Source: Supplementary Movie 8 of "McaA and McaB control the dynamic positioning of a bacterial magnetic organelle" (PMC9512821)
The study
Magnetotactic bacteria make magnetosomes, membrane-bounded organelles that hold magnetic crystals and are arranged in chains. The authors delete genes from one genomic region of Magnetospirillum magneticum AMB-1, including mcaA and mcaB, and examine how magnetosomes are arranged and positioned.

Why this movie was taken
It belongs to a live-imaging set comparing wild type with deletion strains during cell division. This cell lacks mcaB (∆mcaB). Mms6-GFP (green) labels magnetosomes, chiefly those containing crystals. Left panel ("Merged"): GFP with bright-field (grey); right panel ("GFP"): GFP alone. Imaged by inclined-laser (HILO) fluorescence microscopy under a gellan gum pad at 28 °C and about 10% oxygen. The printed clock (hours:minutes) runs from -01:44 to 03:34; what time zero marks is not stated. The movie description says frames are 1 min apart, but 160 frames over this clock fit about 2 min, and the methods give 2 or 3 min. No scale bar.

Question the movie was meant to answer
Where are the labelled magnetosomes in a ∆mcaB cell over time, and does their position change around cell division?

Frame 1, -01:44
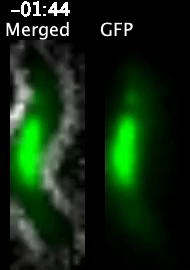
This is a single spiral cell of *Magnetospirillum* AMB-1, whose magnetosomes form by invagination of the inner membrane and then grow magnetite crystals inside. Earlier work shows that the actin-like protein MamK builds filaments along the chain, and that linkers such as MamJ tie magnetosomes to them. This opposes the crystals' magnetic tendency to clump and keeps the chain aligned as the cell's compass needle. Division poses a problem, because the chain must be shared between daughters. In the related MSR-1 it is split at the septum and each half then moves to the middle of its daughter (PMC5059902), whereas in wild-type AMB-1 the magnetosomes stay where they are through division (PMC5550748). McaA and McaB spread AMB-1's crystals into separate subchains; without them crystals gather at midcell, as in MSR-1 (PMC13170167).

The cell now holds most of its Mms6-GFP-labelled, probably crystal-bearing magnetosomes in one unbroken group at midcell, covering roughly a third of its length. Single magnetosomes are not resolved, so small gaps could be hidden. Much weaker signal runs toward both poles, with a slightly brighter patch on one side; this could be unbound or membrane Mms6-GFP, or a few sparsely labelled magnetosomes. No clear constriction is visible, so the cell appears not to have begun visible division. A future midcell septum would have to cut through this group.

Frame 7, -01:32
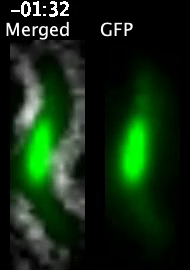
The ∆mcaB cell holds its labelled magnetosomes in place at midcell for these 12 minutes. The group shifts sideways with the whole cell body, so it is the cell that moves on the pad, and the group does not travel toward either pole. It remains one unbroken, elongated block; its slight shortening is close to frame-to-frame variation and could come from a change in tilt or focus.

In other work on AMB-1, magnetosomes keep their positions only while MamK filaments turn over, and they drift in cells lacking MamK. The steadiness here therefore suggests that some MamK-based anchoring survives without mcaB, though 12 minutes is a short test. Magnetic attraction between crystals could help hold the group together, but would not by itself fix it at midcell. The faint patch beside the group fades and returns, so it is weak evidence for separate magnetosomes. No constriction is visible yet.

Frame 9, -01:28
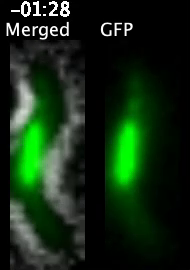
The ∆mcaB cell still keeps its labelled magnetosomes together at midcell. Over these 4 minutes the whole body shifts on the pad and the group is carried with it, with no clear movement toward either pole and no gap opening. Its slightly narrower outline probably reflects focus or tilt rather than tighter packing.

The group stays nearly straight while the cell wall bends around it, as expected of a rigid chain in a helical cell. In MSR-1, the membrane protein MamY helps place the chain along the shortest path through the helix. Here, magnetic alignment between crystals could also straighten it, and this view cannot separate the two.

The faint patch beyond one end of the group now lasts through the interval, roughly in line with it. That slightly strengthens the case for a few weakly labelled magnetosomes along the same track, though membrane Mms6-GFP remains possible. The cell shows no clear constriction.

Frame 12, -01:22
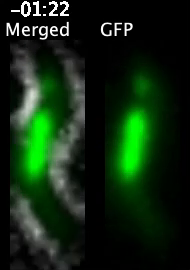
The ∆mcaB cell now shows a compact Mms6-GFP spot between its midcell group and one pole, where the earlier frames had only a faint streak. The spot is distinct at -01:24 and clearest now, with a dim gap between it and the group. Evenly spread membrane Mms6-GFP would not look like this, so one or a few weakly labelled magnetosomes, perhaps with small or immature crystals, become more likely. A local patch of Mms6-GFP remains possible.

The spot lies slightly farther from the group than the earlier patch did. A loosely held magnetosome could have moved along the membrane or a MamK track, but one coming into focus as the cell tilts would look similar. The main group neither shortens nor dims appreciably, so there is no sign that the spot broke away from it.

The main group still moves only with the cell body and stays whole at midcell, with no visible constriction.

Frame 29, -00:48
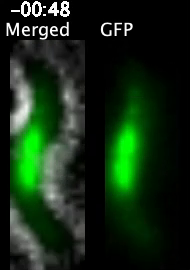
The ∆mcaB cell still keeps its labelled magnetosomes together at midcell, but the group is not always uniform along its length. A shallow waist near its middle is clearest at -01:16 and -01:12, then becomes weaker and comes and goes, with only a slight dip between two brighter halves by -00:48. The halves also meet at a slight angle at times, as if the chain could flex there. This could be a spot with fewer or less-labelled magnetosomes, but a waist that weakens with time does not suggest a chain starting to break. Tilt of a helical cell could produce much of it, and the halves neither separate nor lengthen the group.

The outlying spot now looks more loosely held: from -01:16 its signal lies closer to the group, and it ends as a faint streak nearly joined to it. Any outward movement was therefore not sustained; short-range wandering or changing focus both fit.

The cell body shifts and carries the group with it. No constriction is clear; the inward curve beside the group is the helical bend, already present earlier.

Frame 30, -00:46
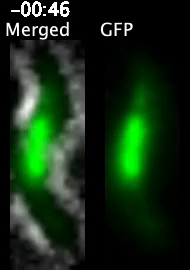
The ∆mcaB cell keeps its labelled magnetosomes together as one midcell group, and the dip between the group's two halves has largely filled in over these 2 minutes. Signal now runs almost evenly along the bar, with only a slight bend left. A lasting break in the chain should not close this quickly, so the earlier hint of weakening loses support. A change in tilt or focus as the cell shifts is the likelier cause, although brief flexing between neighbouring magnetosomes, pulled back into line by their magnetic attraction, would look similar. The group also looks slightly shorter, within the variation seen before.

The cell body moves on the pad and the group goes with it, so there is still no clear travel along the cell. The faint streak toward one pole persists almost joined to the group, with no distinct spot regained. The cell shows no clear constriction, only its helical bend.

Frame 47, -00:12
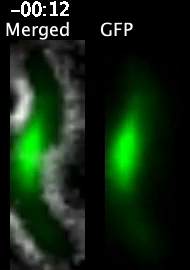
The ∆mcaB cell is probably beginning to constrict across its magnetosome group. From about -00:32 a faint pale bright-field band recurs across the cell, level with the group and beside the helical bend, at a place that stayed dark in earlier frames. It varies with bright-field brightness, but also appears in frames no brighter than the rest, so focus alone does not explain it well.

The labelled magnetosomes stay at midcell, but their signal becomes less even. Until about -00:34 the group is a bar with fairly uniform brightness; by -00:12 it has a shorter bright core, still near the cell's middle, with dimmer tails toward both poles. The whole group, tails included, is little shorter than before, so it has not simply contracted. Magnetosomes at the ends may be spreading out or carrying less Mms6-GFP while those in the middle stay packed, but defocus of a tilted chain would also soften and taper its ends.

The streak toward one pole merges with the group at -00:40, thins to a faint patch by -00:28, and ends as part of the taper. The central dip returns only briefly, around -00:40 and -00:28, so no lasting gap has opened.

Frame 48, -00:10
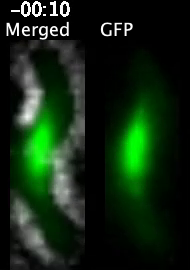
The ∆mcaB cell does not visibly rearrange its magnetosomes in these 2 minutes. The cell body shifts sideways on the pad and the group goes with it, keeping its place at midcell. This fits continued anchoring to the cell, though so short an interval is a weak test.

The bright core with dimmer tails toward both poles survives this shift, so the uneven signal is not a one-frame flicker. More closely packed or more heavily labelled magnetosomes in the middle remain possible, but a chain that stays tilted would give the same taper.

The group now runs clearly from the inner side of one helical bend to the inner side of the next, a nearly straight path through the curved cell. That suggests chain straightness persists without mcaB, whether from scaffold proteins or magnetic attraction between crystals. The faint pale band still crosses the cell at the level of the group, which fits early constriction, but no gap opens in the group.

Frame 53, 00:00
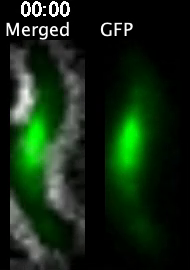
The ∆mcaB cell reaches clock zero with its labelled magnetosomes still in one midcell group. Cell body and group shift together on the pad, so there is no clear travel toward either pole, and the bright core neither lengthens nor opens a gap. The tail on one side fades into a weak haze, while faint signal further toward that pole becomes slightly easier to see. Loosely held or weakly labelled magnetosomes could be spreading there, but a change in tilt or membrane Mms6-GFP would look the same.

The pale bright-field band that crosses the cell over part of the group is strongest at -00:06, weaker at -00:04, and clear again at -00:02. Its brightness follows focus and lighting, but it keeps returning to the same place, so it is probably an early division site. If so, constriction has been under way for about half an hour without parting the chain. Zero itself marks no visible separation: no deep notch is seen on both sides, and any septum near midcell would still have to cut through or displace this group.

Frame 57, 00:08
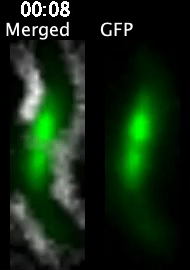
The ∆mcaB cell is probably starting to divide through its magnetosome group. The continuous core becomes uneven by 00:02 to 00:04, then resolves by 00:06 into two clusters, one brighter, with a dip that persists at 00:08. Unlike the earlier transient dips, this one builds over several frames, the labelled stretch lengthens by about a fifth, and the dip falls at the pale bright-field band that was already crossing the cell. The envelope thus probably began to constrict well before the chain yielded.

An ingrowing septum could be prying neighbouring magnetosomes apart against their magnetic attraction. In MSR-1, asymmetric constriction bends and splits the chain this way. Signal still bridges the clusters, so a complete break is not shown, and tilt may exaggerate the dip.

The clusters stay on either side of the presumed septum, with no clear travel toward the daughters' middles. Their unequal brightness could mean unequal sharing or different focus.

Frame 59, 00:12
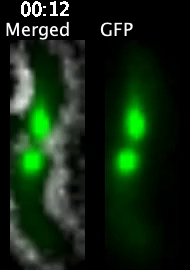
The ∆mcaB cell abruptly bends at its division site as its magnetosome group splits in two. Between 00:10 and 00:12 one half of the cell swings by roughly 10 degrees and its curved outline straightens. In the same step a much darker gap opens in the group, with pale bright-field material now notching the cell on both sides. The clusters no longer share one straight axis. This fits a constriction weak enough to act as a hinge, so that bending daughters lever the chain apart, as described in MSR-1. Rolling of the helical cell could have helped reveal a gap that already existed. Only a faint bridge remains, within blur.

The cluster centres move only slightly apart. Most of the gap comes from each half becoming shorter and more compact, one nearly round. Once the chain breaks, magnetic attraction could draw each half's magnetosomes together, but sharper focus or a chain tilted toward the viewer would also do this.

Both clusters are now bright enough to reach the display limit, so their peaks cannot be compared. The elongated one covers more area and holds about a third more displayed signal, so sharing need not be exactly equal. Both remain beside the septum, with no travel yet toward the daughters' middles.

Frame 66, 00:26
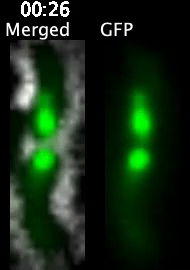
The ∆mcaB cell keeps its split magnetosome group as two separate clusters while the division site between them appears to close further. The gap persists for all 14 minutes, so the break is no passing tilt effect, and by 00:26 pale bright-field material reaches across it, as expected if the septum is nearly complete. Full separation of the daughters is not shown.

Neither cluster sets off toward the middle of its daughter: their spacing barely changes and both stay beside the septum. Their sideways offset shrinks as the cell bodies shift, probably because the daughters swing at the narrow junction. If mcaB-deficient cells recentre their chains as MSR-1 does, that movement has not begun, though 14 minutes is short.

One cluster stays round, while the other carries a dim, increasingly distinct tail toward its far pole. This is probably a few weakly labelled magnetosomes still in line, so the compaction I described at 00:12 did not gather everything in that half.

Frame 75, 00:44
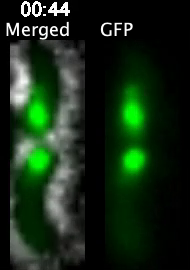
The ∆mcaB cell is starting to move one magnetosome cluster away from the division site. The clusters' centres separate by about 15% over these 18 minutes, and nearly all of this comes from the elongated cluster. It draws closer to its daughter's far pole, going from about 23% to 28% of that daughter's length from the new end. The rounder cluster keeps its distance from its own far pole. New pole wall forming at the septum would leave the distance to the old pole unchanged, so the elongated cluster is probably moving within its cell. Transport along MamK, as described for MSR-1's recentring, could do this, although tilt may contribute and the cluster is still far from its daughter's middle.

Pale bright-field material pinches in from both sides, and a dimmer pale band crosses the junction in every frame. The septum may therefore be nearly complete, but a fine link between the daughters cannot be excluded.

The elongated cluster keeps its dim tail, and the rounder one intermittently shows a faint haze toward its far pole. Both could hold a few weakly labelled magnetosomes outside the compact core, though blur or membrane Mms6-GFP could contribute.

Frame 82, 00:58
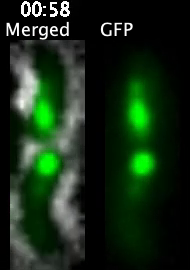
The ∆mcaB cell pauses the movement of its elongated magnetosome cluster, then possibly resumes it. The clusters' spacing and the elongated cluster's distance from its far pole stay nearly flat until 00:56. At 00:58 the spacing rises by about 7%. A single frame could be the daughters swinging at their narrow junction, so renewed movement is not yet established. The rounder cluster stays beside the division site. Movement in a step followed by a pause does not look like steady transport, though 14 minutes is short.

Outside the compact cores, weaker Mms6-GFP now looks more organised. The elongated cluster keeps a narrow tail toward its far pole, sharper by 00:58. The rounder cluster's intermittent haze persists from 00:48 and ends as a faint streak partly detached from the core. Both daughters thus probably carry a few weakly labelled magnetosomes along a track, perhaps on surviving MamK filaments, although membrane Mms6-GFP or tilt could contribute.

The pale band across the constriction dims briefly at 00:52 but is clear again by 00:54, so the septum may be nearly closed. Complete separation remains unproven.

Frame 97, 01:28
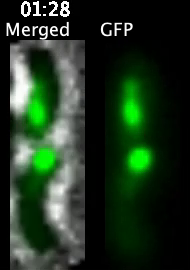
The ∆mcaB cell carries its elongated magnetosome cluster further toward that daughter's middle, while the rounder cluster stays at the division site. The rise in spacing at 00:58 was real: it continues until about 01:08, holds for some 15 minutes, then partly falls back by 01:28. Over the rise the elongated cluster comes closer to its far pole and stays there, now almost two fifths of the daughter's length from the new end. The rounder cluster's distance from its own far pole does not change. One half is thus partly recentring, as both halves do in MSR-1 within about an hour (PMC5059902), and the late fall in spacing probably comes from the daughters shifting against each other.

The two halves also differ in organisation. The rounder cluster remains compact despite repeated shifts of the cell. This makes a true clump, perhaps held by magnetic attraction, likelier than a chain that happens to be seen end-on. The elongated cluster's tail grows brighter relative to a shrinking core. Some magnetosomes may be spreading toward the far pole, or those in the tail may be gaining Mms6-GFP as they mature; focus could also shift this balance.

A pale band still crosses the narrow junction, but separation remains unproven.

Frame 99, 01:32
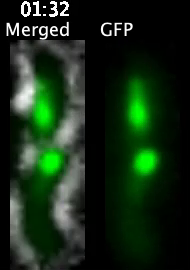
The ∆mcaB daughters keep their magnetosome clusters where they were, one against the division site and the other more than a third of the way along its daughter, with no visible repositioning in these 4 minutes. Both clusters shift sideways with the cell bodies, and their spacing changes no more than it usually does between frames. This fits clusters that remain held to their own cell, although so short an interval says little about slow movement.

The elongated cluster's tail no longer stands out as a nearly separate segment. By 01:30 it is narrower, and by 01:32 it tapers smoothly from a somewhat longer core. This weakens the suggestion at 01:28 that magnetosomes in the tail were steadily spreading or gaining Mms6-GFP. A few loosely held magnetosomes shifting slightly remain possible, but bright-field contrast also softens, so focus or tilt is the simpler explanation. The rounder cluster stays compact through the same change, as a true clump should.

The pale band across the junction dims but is still present, so separation remains unproven.

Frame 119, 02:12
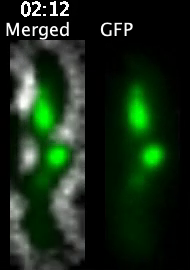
The ∆mcaB daughters are probably pivoting or sliding against each other at their junction, and each magnetosome cluster goes with its own cell. The sideways offset between the clusters nearly doubles, and their centres come about a tenth closer over these 40 minutes. Each cluster keeps nearly the same distance from its own far pole, so neither has moved back within its cell; the elongated one simply pauses about a third of the way along its daughter.

The junction itself changes. The pale band that crossed it fades and is gone by about 01:56, leaving a broad dark contact between two separate pale notches. The daughters' ends probably now overlap as they pivot; a constriction that reopened is less likely. Either way, complete separation remains unproven.

Beyond the rounder cluster, a faint streak toward its far pole becomes clearer and ends as a dim spot set off from the core. A few weakly labelled magnetosomes on a track are now more likely there, although focus could reveal a spot already present. The elongated cluster's tail briefly forms a knob at 01:46 to 01:52, then tapers again, so it shows no sustained spreading.

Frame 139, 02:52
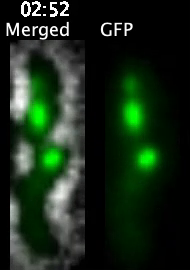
The elongated cluster in one ∆mcaB daughter now probably has a few weakly labelled magnetosomes set apart from its core. Its tapering tail resolves into a dim spot by about 02:20 to 02:26, blurs toward a streak at 02:38 to 02:46, and returns as a clearer spot by 02:52. The spot lies beyond that daughter's middle, on the far-pole side, so the daughter's middle falls between spot and core. Because the spot recurs at about the same distance from the core, my 01:32 preference for focus or tilt was too strong, though focus may still explain the streak phase. Loosely tethered magnetosomes could be spreading along a track, or immature ones at the chain's end could be gaining Mms6-GFP.

The bright core stays a little over a third of the way along its daughter, and the rounder cluster stays against the junction. Their spacing shrinks slightly further until about 02:30 and then recovers, so the approach seen by 02:12 has reversed. The core's distance from its own far pole changes little, so shifting daughters still explain most of this.

The dim spot beyond the rounder cluster fades into haze, weakening the case for a stable second group there. The daughters remain in broad dark contact, so separation is unproven.

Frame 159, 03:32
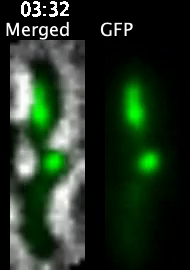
The ∆mcaB cell resumes moving the elongated magnetosome cluster toward its daughter's middle. The two clusters' centres separate by about 17% over these 40 minutes, mostly by 03:04. Again the elongated cluster does nearly all the moving: it comes closer to its far pole and ends more than two fifths of the daughter's length from the new end. The rounder cluster's distance from its own far pole is unchanged. This makes late recentring in one daughter likely. It is a second step after a pause of over an hour, as intermittent engagement with MamK could produce, though tilt may contribute.

The dim outer spot shifts with the core until about 03:04. From 03:08 signal fills the gap between them, and by 03:32 the tail nearly matches a narrower core, so the labelled stretch spans the daughter's middle. Magnetosomes may be sliding out of the core along a track, or those in the tail may be maturing and gaining Mms6-GFP.

The rounder cluster remains a compact clump beside the junction, so the daughters differ. They stay in broad dark contact, so separation is not shown.

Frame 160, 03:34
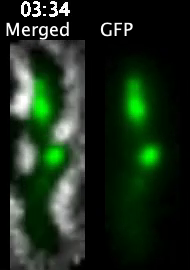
The ∆mcaB daughters end the movie with their magnetosome clusters in essentially the same places, since both move with the shifting cell bodies and the small drop in spacing is within frame-to-frame variation. The elongated cluster keeps its length, yet its tail dims relative to the core, so the near-even brightness I stressed at 03:32 was probably partly focus or tilt; a longer chain is still likely, steady filling of its tail less so. A faint spot reappears beyond the rounder cluster, consistent with a few weakly labelled magnetosomes there.

Across the movie, this cell held one midcell group and split it around 00:06 to 00:12. The rounder half then stayed at the junction for over three hours, while the elongated half moved most of the way to its daughter's middle in two steps, separated by a long pause. Anchoring, splitting and at least one-sided recentring therefore appear possible without mcaB. In the study's wild-type movie the labelled magnetosomes already lie in two groups on either side of the future septum and do not move apart after division. A midcell group that must be cut therefore differs from that cell. The daughters remain in broad dark contact, so complete separation is not shown.

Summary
*Magnetospirillum* AMB-1 builds magnetosomes from its inner membrane. Other work shows that MamK filaments and linker proteins hold them in a chain, which division must share between daughters. This ∆mcaB cell kept its Mms6-GFP-labelled magnetosomes in one nearly straight midcell group from -01:44 to about 00:00, carried along only as the cell body shifted. A faint pale band, probably early constriction, crossed the cell at the group from about -00:32. A dip opened there between 00:06 and 00:08. Between 00:10 and 00:12 one half of the cell swung at this site, and the group split into two compact clusters. The rounder cluster then stayed at the junction, at a constant distance from its far pole, until 03:34. The elongated one moved toward its daughter's middle in two steps, between about 00:26 and 01:08 and between about 02:52 and 03:30. From 01:32 to 02:12 the daughters pivoted, bringing the clusters closer without moving either within its cell. The pale band across the junction faded by about 01:56, leaving broad dark contact, probably overlapping ends; complete separation was not shown.

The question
Before division, the labelled magnetosomes sit in one midcell group that does not travel (-01:44, -00:46). At division the group splits in place, so each half lies near its daughter's new end (00:12). Afterwards position changes in one daughter only. The elongated half goes from about a fifth of the daughter's length from the new end (00:12) to almost two fifths (01:12) and then more than two fifths (03:24), with its tail past the middle. The rounder half stays put for over three hours (01:28, 03:34). In the study's wild-type movie, labelled magnetosomes already lie in two groups on either side of the future septum and do not move apart after division, which fits the static magnetosomes reported for wild-type AMB-1 (PMC5550748). In its ∆MIS and ∆mcaA movies a midcell group splits and both halves move well apart, largely within about half an hour. This ∆mcaB cell resembles those deletions, more slowly and on one side. One cell per strain cannot show what is typical, and magnetosomes with little Mms6-GFP may be missed.

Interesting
First, the two halves behaved differently. One became a lasting round clump at the junction, while the other kept a tail and partly recentred. One daughter may have inherited less scaffold, or its chain may have collapsed magnetically. I am confident of the difference, not the cause. Electron tomography of the same cells, labelled MamK, and growth without iron, to prevent crystals, could test this.

Second, the elongated cluster moved in steps with a pause of over an hour. Its shrinking distance to the old pole means that new wall at the septum cannot explain the movement. In a proposed model, loss of McaA and McaB lets MamK push magnetosomes toward midcell (PMC13170167); intermittent attachment to such filaments is my guess. Confidence in the movement is moderate to high, in the cause low. Tracking clusters against fixed wall marks, with and without mamK, would test it.

Third, faint spots recurred beyond both clusters. They may be small or immature magnetosomes loosely held along a track; confidence is low, because focus and membrane Mms6-GFP can mimic them. Labelling all magnetosomes with a general membrane marker, plus pulse-chase and correlative electron microscopy, would test this.

